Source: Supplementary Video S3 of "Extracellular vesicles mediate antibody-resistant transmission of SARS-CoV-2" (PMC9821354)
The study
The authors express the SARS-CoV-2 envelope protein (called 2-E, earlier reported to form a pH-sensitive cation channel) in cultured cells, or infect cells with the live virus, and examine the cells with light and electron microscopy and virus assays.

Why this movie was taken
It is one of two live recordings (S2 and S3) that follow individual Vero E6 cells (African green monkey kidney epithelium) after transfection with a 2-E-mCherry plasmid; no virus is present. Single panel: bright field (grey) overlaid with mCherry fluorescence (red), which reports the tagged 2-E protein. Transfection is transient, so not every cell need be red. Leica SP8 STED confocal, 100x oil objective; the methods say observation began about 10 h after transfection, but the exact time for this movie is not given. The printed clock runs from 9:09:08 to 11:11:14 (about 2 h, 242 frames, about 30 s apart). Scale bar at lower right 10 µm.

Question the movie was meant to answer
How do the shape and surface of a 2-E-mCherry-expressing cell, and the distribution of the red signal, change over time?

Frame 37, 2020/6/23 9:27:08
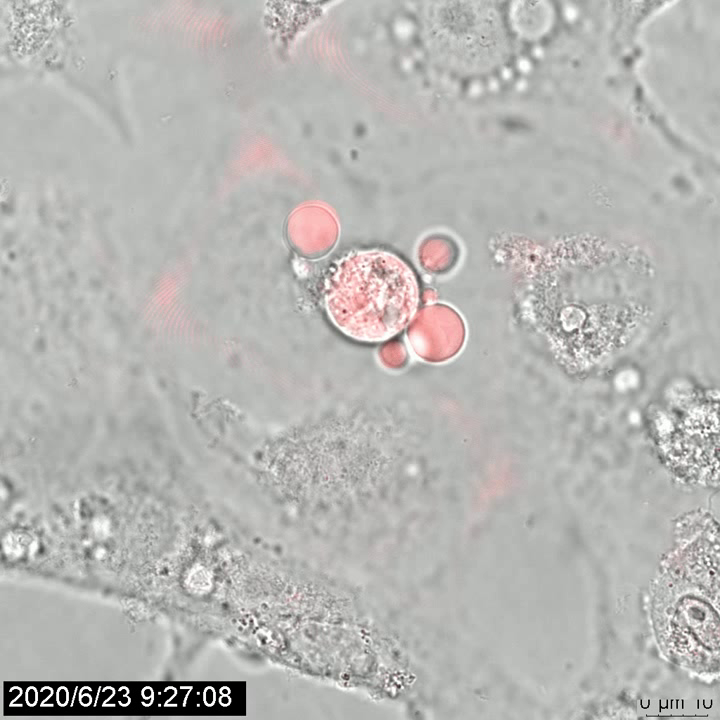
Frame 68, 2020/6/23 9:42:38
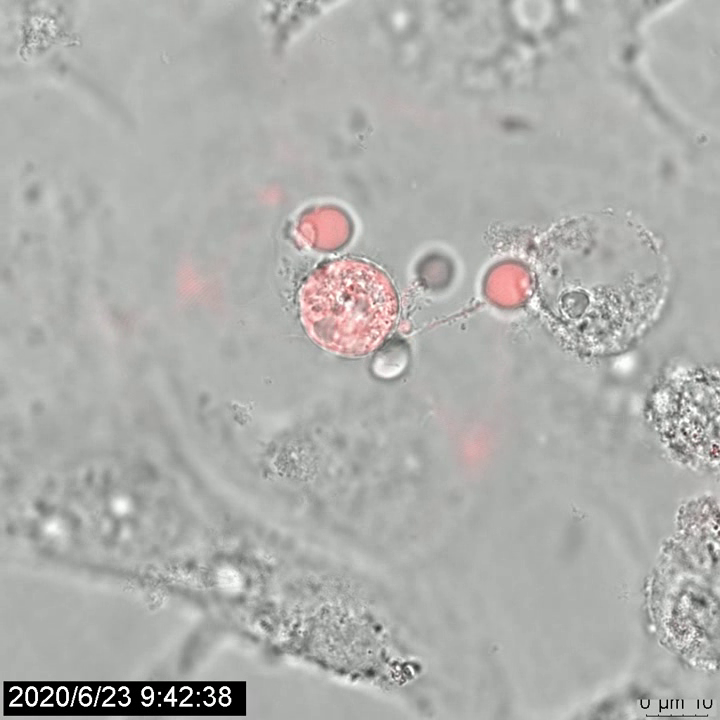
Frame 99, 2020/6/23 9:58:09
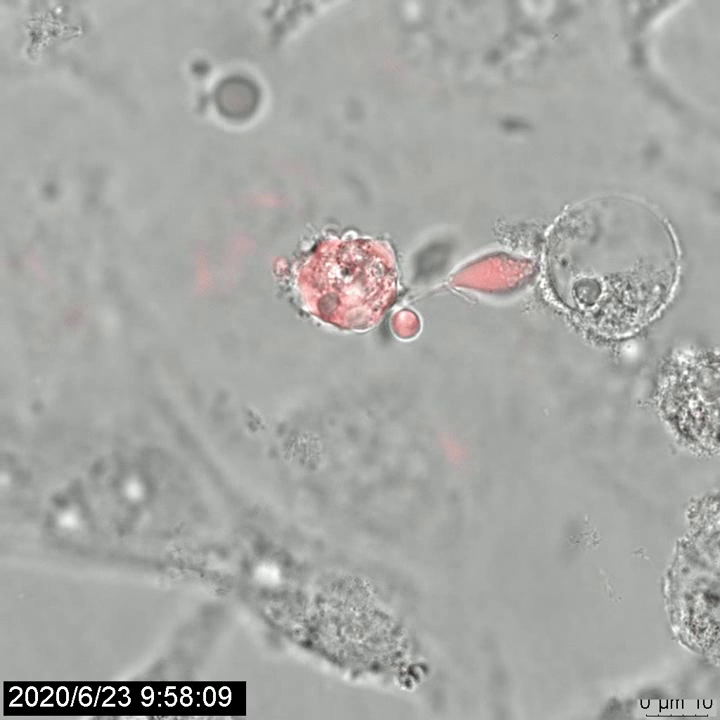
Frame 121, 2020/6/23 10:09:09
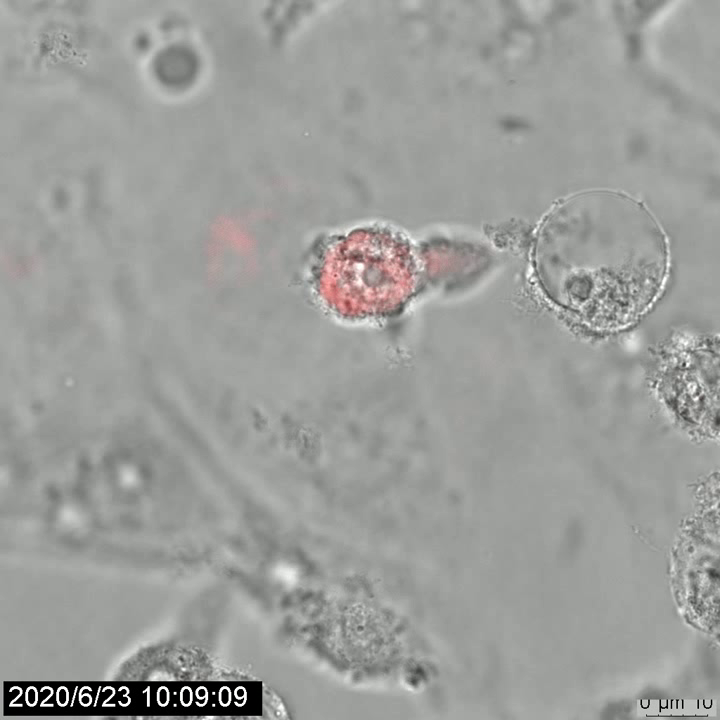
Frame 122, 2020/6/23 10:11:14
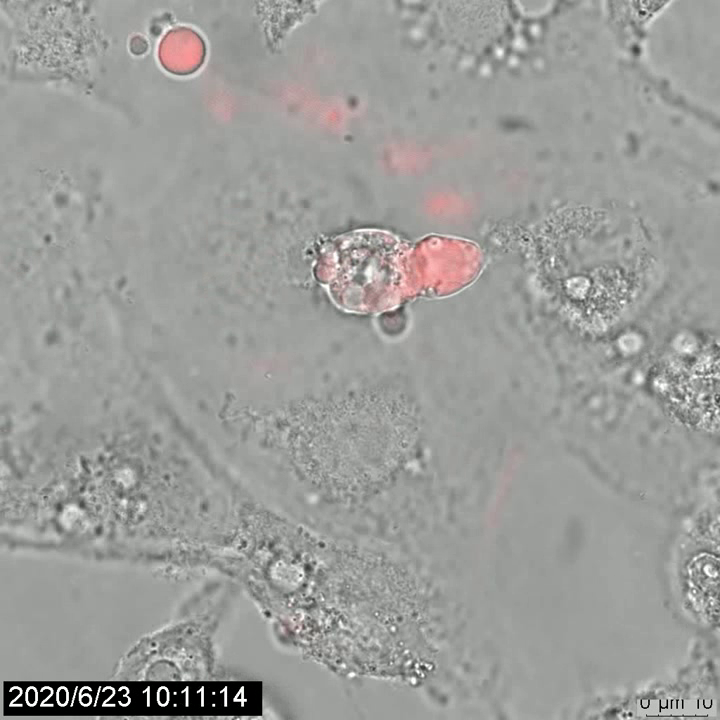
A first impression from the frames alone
Two cell-attached blebs become angular together while the detached vesicle stays round. Seen: the largest bleb turns from a sphere (frames 76-90) into a spindle (97-99). The upper bleb, which does not visibly touch the neighbour, becomes a teardrop (83) and then a rhomboid (90-99). The vesicle freed near 9:53 stays round in the same medium. Known: a fluid, membrane-bound sphere becomes a spindle only if it is pulled, loses volume relative to membrane area, or gains a stiff, contractile cortex. Inference: stretching between the tether and the neighbour, as my notes proposed, does not readily explain the upper bleb. A signal or force supplied by the cell, such as actin reassembly, drainage through the tether or tether tension, may act on both attached blebs. The freed vesicle serves as an accidental control against a general osmotic change in the medium.

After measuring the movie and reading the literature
Tethered blebs turn pointed; freed one stays round
In one dying cell, two of three bubble-like swellings still tied to it stretched into pointed shapes while the one vesicle that had floated free stayed round; pulling on the tied ones is the simplest explanation, but the force was not measured.

The cause could not be tested here: there is no actin or myosin marker, no 3D view of the upper bleb and no cut tether. What follows rests on one cell, plus one similar event in movie S2.

A Vero E6 cell dying after expression of the viral envelope protein carries red blebs on thin tethers. Two of its three attached blebs lose their round shape markedly. The large one goes from 9.1x8.0 to 13.2x5.8 µm, with an aspect ratio of about 1.15 rising to 2.28 at frame 98; the upper one rises from about 1.05 to 2.51 at frame 94. The third is angular only briefly. The single freed vesicle stays at 1.02-1.08 although it too is out of focus, so blur did not create the angular outlines. The observation is real.

Two measurements weaken the first reader's inference. The upper bleb becomes a teardrop about five minutes before the large one stretches, and partly rounds up again; only the main rise is shared. And the vesicle was already near-round before it left, while the upper bleb was not, so it is a weak control.

The simplest cause is pulling along strands. The large bleb's points lie where tether and neighbour touch it, its stretching overlaps the closing of the gap to the cell, and it has joined the cell by frame 122. In S2 a round bleb pair on a strand becomes pointed, reaches its cell and shows thin strands at its corners. Evidence against: much of the gap's closing is the cell's own shift; no outer anchor on the upper bleb is resolved; and pointed bodies on strands in S2 stay outside their cell. A re-formed contractile cortex, as in ordinary bleb retraction, may contribute, since the large bleb turns granular with a rough edge. Volume estimates are too noisy to exclude some drainage.

The source paper pictures this. Supplementary Fig. S5c shows the same cell with both angular blebs, and its legend says vesicles were pulled back by an elastic rope and fused with the cell. I found no mention of shape, timing or the freed-vesicle comparison. Other opened papers cover bleb retraction, strings of apoptotic blebs and contractile released vesicles. What remains is a small mechanical detail of a reported process.

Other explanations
1) Re-formed actin cortex supplied by the cell, one of the reader's options (about 25% as main cause). For: the large bleb turns granular with a rough far edge from about 92-99 (red variation 0.07-0.13 at 92-95 to 0.17-0.22 at 98-100, but 0.10-0.16 before stretching); ordinary blebs retract with a new cortex (PMC4632591, PMC7817837). Against: no marker; the lower bleb recovers within minutes and the upper partly reverses; focus also changes texture.
2) Drainage through the tether (about 5% as main cause). For: volumes of 211-235 µm3 at 97-98 and 126-207 later; red lobe at the tether base at 103. Against: 276-360 at 92-96 and 288 at 100; upper bleb flat. Not excluded as a contributor.
3) Osmotic change of the medium (under 3%). Against: the free vesicle stays round. Weak control: a vesicle without spare membrane could stay round. Its dark area falls from 1689 to about 1390-1480 px by 118-121, which may be focus or shrinkage.
4) Defocus or masking artefact (about 2%). Against: the defocused free vesicle measures round; the large bleb is near focus.
5) Flow or drift of the medium (about 5%), which could explain the early upper teardrop.
The reader's argument that stretching cannot explain the upper bleb is not established: an unseen outer anchor or drag remains possible.

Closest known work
Nearest: PMC9821354 (source, opened): same cell and frames, pull-back by an elastic rope stated. Left as new: only the measured shape change, its timing (upper bleb about 5 min earlier) and the round freed vesicle.
PMC4632591 (opened in part): model of bleb retraction by cortex plus membrane shrinkage, with wrinkling; blebs sit on the cell, no long tether.
PMC7817837 (opened in part): cytoplasm of retracting blebs is less fluid as actin cortex reassembles; no tethered blebs in the passages read.
PMC4490561 (opened in part): beads-on-a-string protrusions of dying monocytes, controlled by actomyosin contraction; beads are sheared off, not returned.
PMC11906356 (opened in part): blebbisomes, large released vesicles that keep contractile blebbing; here the freed vesicle stays round.
PMC11900186 (not opened, abstract only): tension makes bulges on retraction fibres.

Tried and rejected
Defocus as cause: rejected by the defocused round vesicle. Drift (at most about 1.6 px per frame) and repeated frames: nothing that matters; one refocus and time jump at 121/122. Steady volume loss: not supported, but the estimate is noisy. Strict synchrony: rejected. Outer anchor of the upper bleb: looked for with stretched contrast, tapering tip only. Approach distance: mostly confounded by the cell mask shifting. Vesicle values for 56-88 in a check included neighbouring red and were replaced by; a check's 1.68 at frame 88 is the vesicle merged with a smear or small bleb. S2: the bleb measures 1.05-1.15 in most of frames 5-18, 1.20-1.28 at 8, 12 and 13; after 18 the mask includes a second lobe, so its pointed shape is judged by eye. The large attached S2 body also looks oval at frame 40, cause unknown. Searches found no paper on pointed, long-tethered blebs being reclaimed; abstracts and titles only, so not exhaustive.

